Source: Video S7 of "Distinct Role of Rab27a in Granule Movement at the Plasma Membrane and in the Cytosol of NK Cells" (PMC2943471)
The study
The authors track lytic granules, the compartments that carry cell-killing proteins, in live, unstimulated natural killer (NK) cells. They test what the small GTPase Rab27a and the cytoskeleton do in granule position and movement, both at the plasma membrane and in the cytosol.

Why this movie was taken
It shows a live cell of the human NK line NKL in which Rab27a is knocked down by a stably expressed shRNA. Lytic granules are green, labelled with GFP-FasL. Spinning disc confocal, single 3D view; each time point is a stack of 40 planes 0.2 µm apart. 20 time points, about 1 s each by the caption; the printed clock shows 1.272 s on the first frame supplied and 0.000 on the last, so the file may start at the second time point and wrap round. Each grid square is 1.0 µm. Coloured lines are computed granule tracks; in a related figure colour gives time, from blue (start) to yellow (end), probably also here.

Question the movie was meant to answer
How are lytic granules distributed inside a cell with reduced Rab27a, and how do they move, if at all?

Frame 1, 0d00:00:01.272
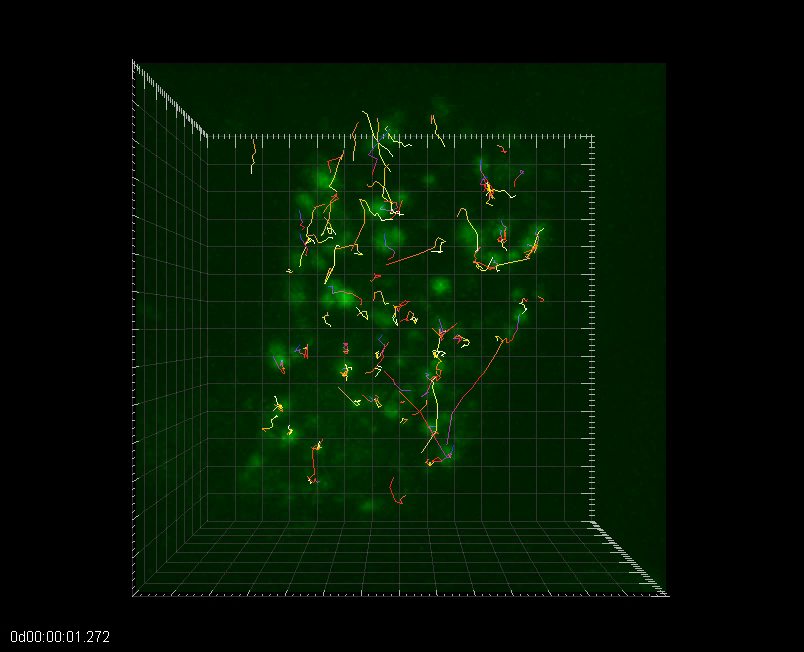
An NK cell kills by releasing lytic granules, secretory lysosomes loaded with perforin and granzymes, at its contact with a target. From other work, dynein and kinesin carry granules along microtubules, cortical actin influences their final approach, and Rab27a, acting through effectors such as Munc13-4, helps dock and prime them at the plasma membrane. In Rab27a-deficient T cells from ashen mice, granules still polarize but fail to dock and release. Here Rab27a is depleted in a resting NKL cell, so the movie asks whether cytosolic granule distribution and transport persist without its full supply.

With no target to polarize toward, the granules are scattered: GFP-FasL marks many separate compartments through a cell roughly 10 µm across, some bunched in small groups, rather than one tight cluster. This projected view cannot show which ones touch the membrane.

The tracks, already drawn for the whole recording, indicate mixed mobility. Many granules stay within about a micrometre, tangling as if tethered or caged, while a few travel several micrometres on straight or curved paths, one about 5 µm. Such directed runs probably reflect motor transport along microtubules, although a long step across one second could be two granules wrongly linked. Motion itself must be judged from later frames.

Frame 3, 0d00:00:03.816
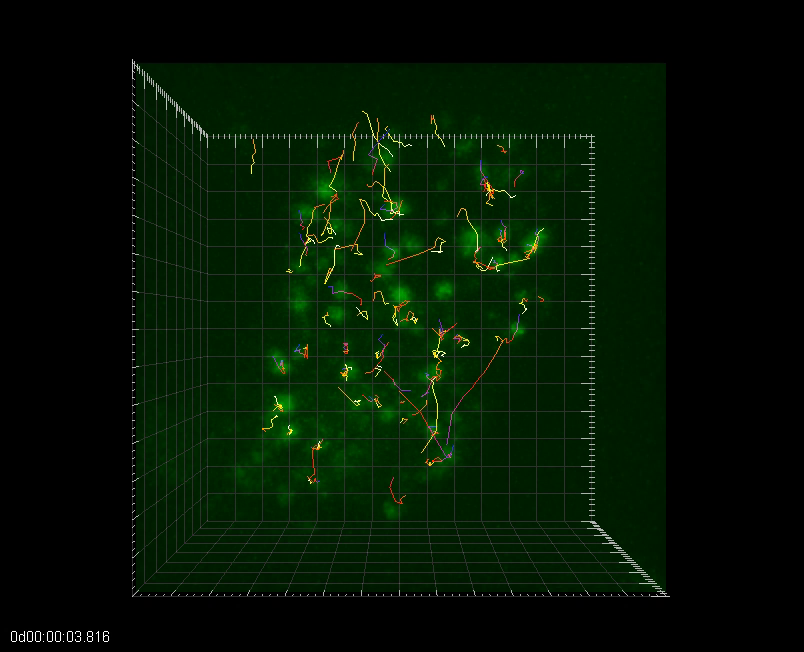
Granules are still being transported in this Rab27a-depleted cell, but unequally. Over about 2.5 s, a granule at the cell edge advances roughly 0.5 µm along its own short track, near 0.2 µm/s. Another, nearer the cell's interior, appears to shift nearly 1 µm along its track. Both sit on the early-coded ends, which supports reading track colour as time. Such paths suggest motors on microtubules, though two or three positions cannot prove it. Distances here are read against the rear grid, so for granules nearer the viewer they could be about a quarter smaller.

At one end of the cell a bright cluster and its neighbours shift together by 0.3-0.4 µm toward the interior, possibly a shared flow of cytoplasm or cortex rather than separate motor runs.

Meanwhile an isolated granule near the cell's middle and the arc-shaped group beside it barely shift, probably tethered or confined in crowded cytoplasm. A bright pair gives way to a fainter spot, while a bright one appears about 2 µm away. This could be a fast run near 1.6 µm/s, but a neighbouring granule moving in or brightening would look the same. The overall scatter persists, with no convergence to one cluster.

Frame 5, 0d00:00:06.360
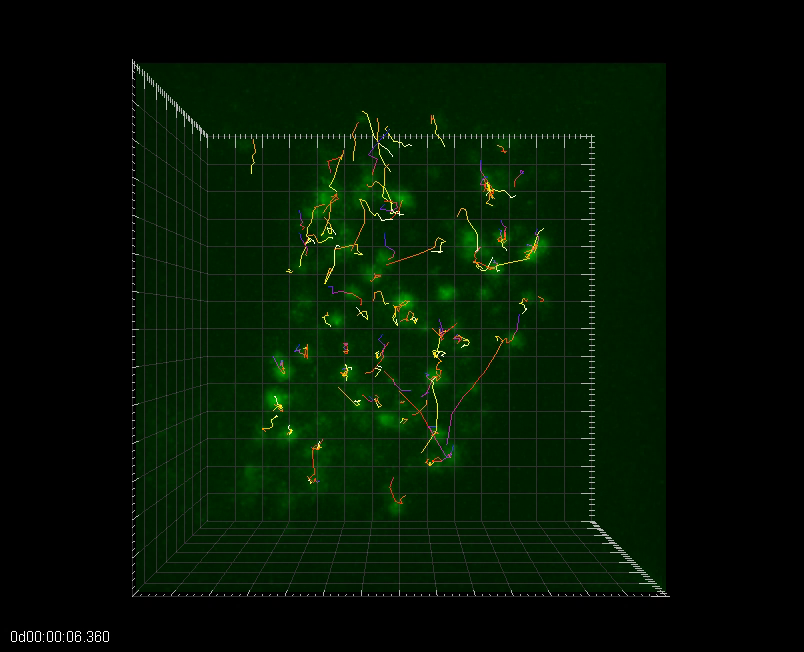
The Rab27a-depleted cell sends granules out on new directed paths while others jiggle in place. A small granule becomes visible on the inner side of the arc-shaped group and, about 1.3 s later, a similar spot lies roughly 0.6 µm farther away. If it is the same granule, its speed of about 0.45 µm/s would suit motor transport along a microtubule. A fainter granule moves about 1.3 µm in 2.5 s, near 0.5 µm/s, along the longest computed track, heading up the cell edge toward the slow edge granule, which itself creeps only about 0.35 µm.

A granule near the opposite edge has brightened since the start, shifts about 0.3 µm and partly returns, and the isolated central granule stays within about 0.2 µm. Such small reversals suggest tethering, crowding or opposing motors. The brightening could be granules stacking together in this projected view, or one label-rich granule arriving.

The bright cluster at the end of the cell stays compact and shifts another 0.3 µm inward, so it is moving as a group rather than coming apart.

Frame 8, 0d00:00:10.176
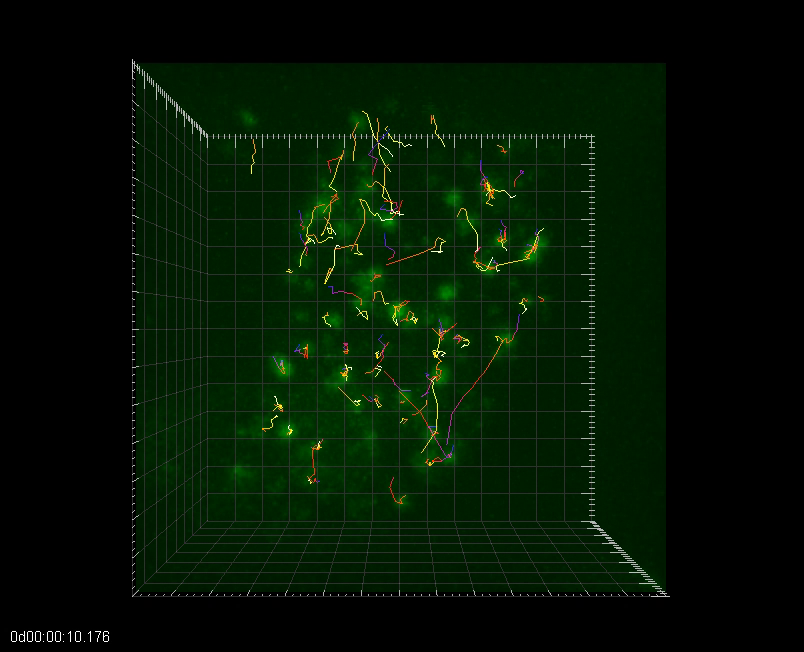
Directed transport is now clearer, because individual granules in this Rab27a-depleted cell start and stop runs. A bright granule leaves the arc-shaped group and travels about 1.5 µm in two steps between 6.4 and 8.9 s, near 0.6 µm/s, then holds its new position. A steady heading and an abrupt pause suggest motor transport along a microtubule, followed by detachment or capture. The smaller granule that separated from the arc does the reverse: it hardly moves at first, then runs inward by about 0.7 and 0.9 µm in successive intervals, near 0.7 µm/s, passing beneath the isolated central granule.

A faint granule keeps following the long track up the cell edge, covering about 1.6 µm in 3.8 s, near 0.4 µm/s. The brighter edge granule ahead of it creeps only about 0.3 µm, and the isolated central granule stays put, so near neighbours behave very differently.

The granule near the opposite edge, which had brightened over several seconds, disappears within 1.3 s. A fast run, a cluster scattering, or movement out of the imaged volume seems likelier than secretion in this unstimulated cell, but the frames cannot decide.

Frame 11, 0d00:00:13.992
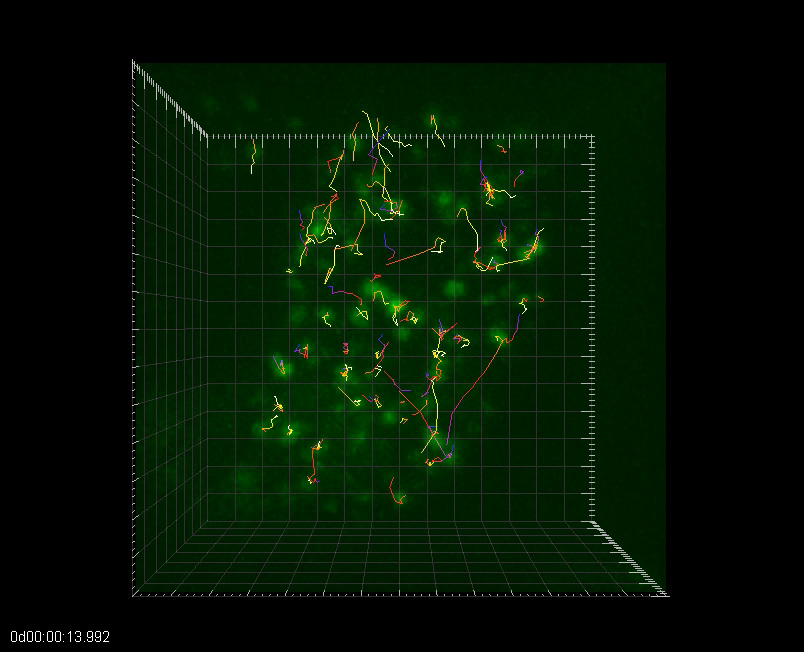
The granule that separated from the arc-shaped group keeps running through this Rab27a-depleted cell. From beneath the isolated central granule it moves in three successive steps toward and then under a second, mid-cell group, covering about 1.6 µm in 3.8 s, near 0.4 µm/s. Holding one heading past the first group and the central granule favours motor transport along a microtubule over random jostling, although neighbours near the mid-cell group make its identity less certain there.

At that mid-cell group, diffuse signal stretches into a short chain, then draws back into a compact spot. Granules sliding past one another in crowded cytoplasm could do this, as could movement during the roughly 1 s z-stack. Along the edge, the faint granule on the long track can no longer be separated from the edge granule, whose signal elongates and brightens slightly, as if it had caught up.

At the end of the cell, the bright cluster moves about 0.85 µm inward, near 0.2 µm/s, and a separate granule farther out moves about 0.8 µm in nearly the same direction. The other half of the cell shows no matching shift, so this looks like a regional inward flow rather than drift of the whole cell.

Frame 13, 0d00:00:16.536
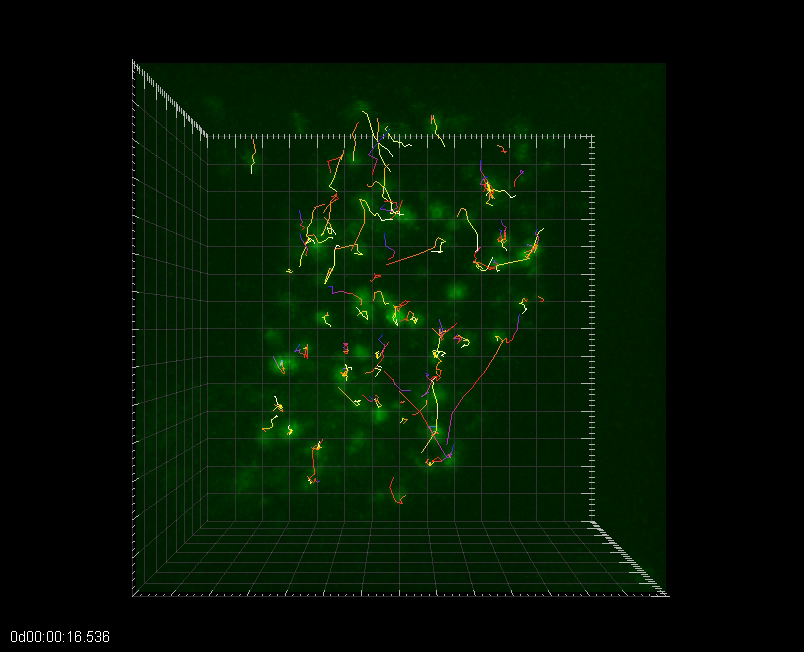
One granule in this Rab27a-depleted cell passes a local group without stopping. The granule that came from the arc moves on from the underside of the mid-cell group in two further steps, covering about 1.7 µm in 2.5 s, near 0.7 µm/s. Its heading is almost the same as on approach, so a single long transit fits better than one granule joining the group and another leaving, and it suggests motors on one microtubule or a bundle. The group itself loosens as its two bright granules each shift roughly 0.4-0.5 µm, so its members are probably neighbours rather than firmly linked.

Inward movement at the end of the cell continues, about 0.4 µm in 2.5 s for the region as a whole. The bright cluster there shifts with it for one more interval and then gives way to diffuse signal, so its granules probably spread apart or separate in depth.

Near one edge, a second granule appears beside the bright one, and their signals then partly merge. This projected view cannot distinguish contact from overlap. The isolated central granule moves only about 0.3 µm, and the slow edge granule dims nearly in place, perhaps shifting in depth. The wider scatter persists.

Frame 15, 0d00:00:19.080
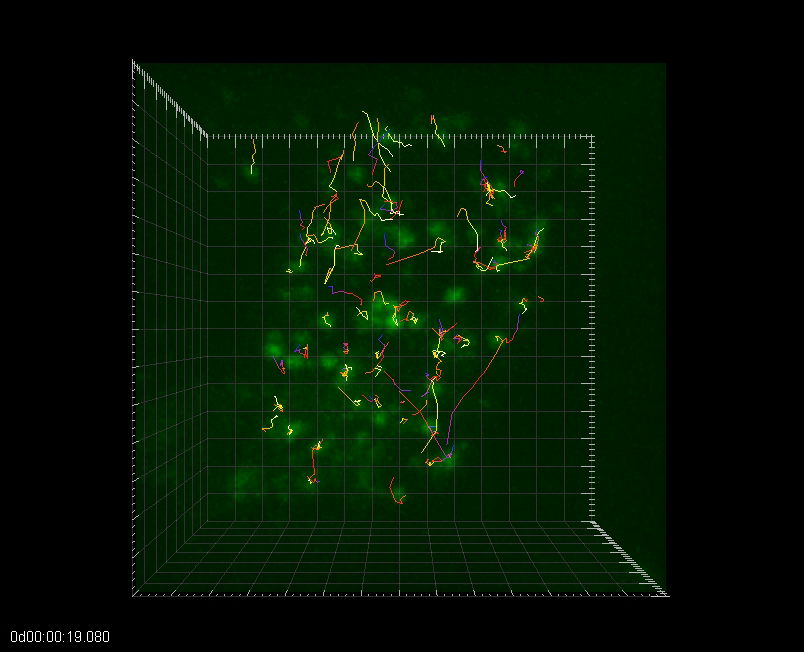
The long-running granule in this Rab27a-depleted cell slows after crossing much of the cytoplasm. It travels about 1 µm in one interval, near 0.8 µm/s, then only about 0.3 µm in the next. Followed back frame by frame to the arc-shaped group, it has covered roughly 5-7 µm in 14 s, averaging near 0.4-0.5 µm/s, with its direction mostly kept. That distance, with runs and near-pauses, is the best evidence here for motor transport along microtubules.

At the end of the cell, inward movement is shared: two granules about 1 µm apart shift roughly 1.0 and 0.65 µm, and their neighbours about 0.5 µm, in the same direction. Cytoplasmic or cortical flow, or retraction of that end, could carry them. The central granule and the opposite half of the cell hardly move, so whole-cell drift does not explain it. A bright granule that appears at this end then seems to run about 1.2 µm inward, near 0.9 µm/s, faster than the flow around it.

The partly merged pair near one edge separates as the bright granule moves about 0.6 µm away and its companion stays, so the merger was probably overlap or brief contact rather than fusion. In the mid-cell group, signal beside a bright granule shifts toward it and forms a broader patch, probably another transient grouping.

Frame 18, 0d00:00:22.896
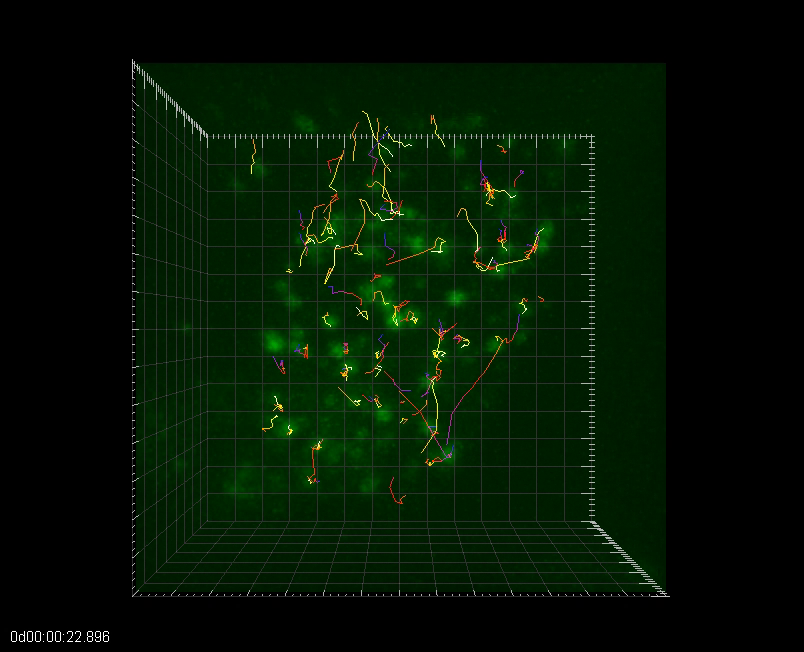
The long-running granule in this Rab27a-depleted cell now reverses. It creeps about 0.2 µm farther, then moves back toward the interior by nearly 0.8 µm over 2.5 s. In other systems, dynein and kinesin on one vesicle are enough to produce such reversals (PMC10662051), so a change of winning motor is a reasonable guess, although no motor is labelled.

At the end of the cell, the bright granule that had begun to run inward continues by about 0.8 and 0.6 µm in successive intervals, near 0.6 µm/s, and is then gone from that place. A fainter signal about 1.5 µm deeper on a similar heading could be the same granule at about 1.2 µm/s, but a neighbour shifting in depth could look identical. Slower granules around it still move inward at roughly 0.15-0.2 µm/s.

The broad patch in the mid-cell group resolves into separate granules: its brightest shifts only slightly, while a neighbour creeps away for about 2.5 s and then moves faster, ending nearly 1 µm from its starting place. This supports contact or overlap in depth rather than fusion. The isolated central granule moves about 0.1 µm and the bright granule near one edge within about 0.4 µm, so mobility still differs between granules, and the population stays scattered.

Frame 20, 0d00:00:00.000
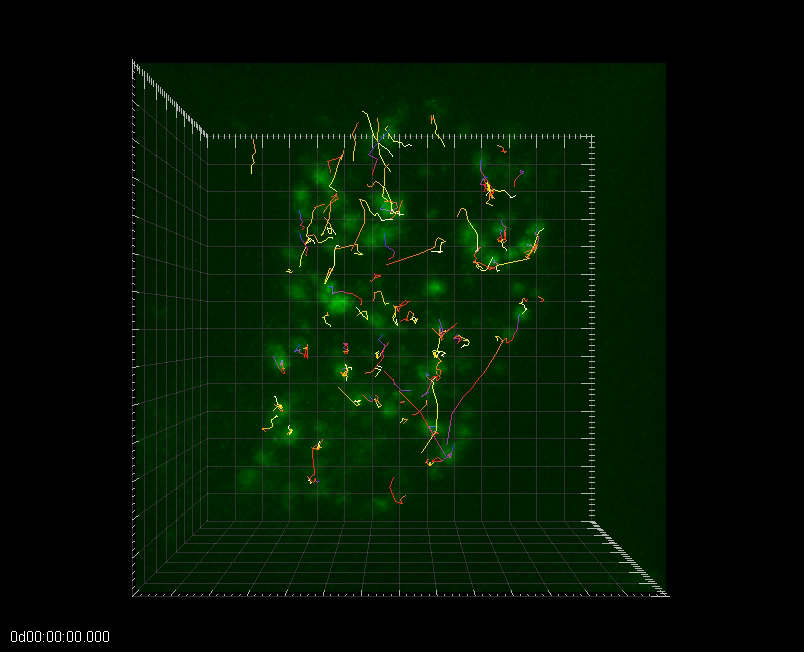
Granules in this Rab27a-depleted cell are still rearranging in the last true interval, about 1.3 s, to much the same extent as before: a granule toward the flowing end shifts roughly 0.25 µm, one in the mid-cell group about 0.4 µm, and the reversed long-running granule about 0.3 µm, while the isolated central one holds still. The clock then returns to zero, so the abrupt redistribution is the recording's starting state, not granules regrouping. Granules lie on several early-coded track ends here, which supports colour as time.

Comparing this start with the end about 24 s later, the arc-shaped group has largely dispersed and a bright patch across the cell from it has broken up, yet granules remain scattered throughout the cell. Granules at one end have moved inward by about 2 µm on average, whereas those in the other half show no net shift. The isolated granule's small shifts add up to roughly 0.8 µm, perhaps a slow drift or loose tether.

Cytosolic transport therefore persists despite Rab27a depletion, probably on microtubules for the fast runs. Residual Rab27a could contribute, and without a control cell or membrane view, this movie alone cannot show whether speed or docking changed.

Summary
NK cells store perforin and granzymes in lytic granules, which in other work motors carry along microtubules and Rab27a helps dock at the plasma membrane. In this resting, Rab27a-depleted NKL cell, GFP-FasL granules stay scattered over the whole recording, about 24 s, never gathering into one cluster. They move unequally. One granule separates from the arc-shaped group at about 5 s, passes a mid-cell group and crosses roughly 5-7 µm of cytoplasm by 19.1 s, in runs of up to 0.8 µm/s with near-pauses, then reverses. Another leaves the arc between 6.4 and 8.9 s, running about 1.5 µm at 0.6 µm/s before stopping, and a faint one follows the cell edge at 0.4-0.5 µm/s. Granules at one end of the cell instead drift inward together, about 2 µm in all, while the other half shows no net shift. Others only jiggle. Local groups form and loosen, and the arc largely disperses. The runs probably reflect motors engaging microtubules, although neither is labelled. The final zero-clock frame is the starting state, so its sudden rearrangement is not biological.

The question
In this Rab27a-depleted cell, lytic granules are dispersed singly and in loose groups, and many move: directed runs, a slow shared inward flow and confined jiggling coexist. The movie answers this descriptive question clearly for one cell. Runs are best supported at 5.1-19.1 s (the long transit), 6.4-8.9 s and 3.8-10.2 s (the cell-edge run). It answers the role of Rab27a only partly: transport continues, so a full supply is not essential. The study's other movies help, with one cell each. The untreated cell's granule pattern is about as changed after 2.2 s (correlation 0.46) as this cell's after 2.5 s (0.44), whereas with nocodazole it barely changes (0.94 after 3 s), which supports dependence on microtubules in NKL cells. In the TIRF movie, the knockdown field has far fewer membrane-near spots than the wild-type one (5-12 against 32-40 in sampled frames), although it is noisier. So these examples suggest fewer granules at the membrane with cytosolic movement largely kept. This movie itself cannot assess docking.

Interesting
1. Granules at one end move inward together at about 0.1-0.2 µm/s, several times slower than the runs. The still opposite half argues against whole-cell drift. Actin flow, retraction of that end or sliding microtubules could carry them; a local tilt of the cell is also possible. Confidence: high for the motion, low for the cause. Test: labelled actin and tubulin with a membrane marker, plus acute latrunculin or nocodazole.

2. The long-running granule passes close to the mid-cell group without joining it, then reverses. It could follow one microtubule or a bundle with opposing motors attached. Confidence: moderate for identity, because neighbours are close; low for the motors. Test: photoactivate single granules, image microtubules and the centrosome, and inhibit dynein.

3. Groups resolve into separate granules, suggesting brief contact or overlap in depth rather than full fusion. Confidence: moderate for separation, low for contact. Test: higher-resolution 3D imaging and exchange of photoconverted luminal cargo between granules.

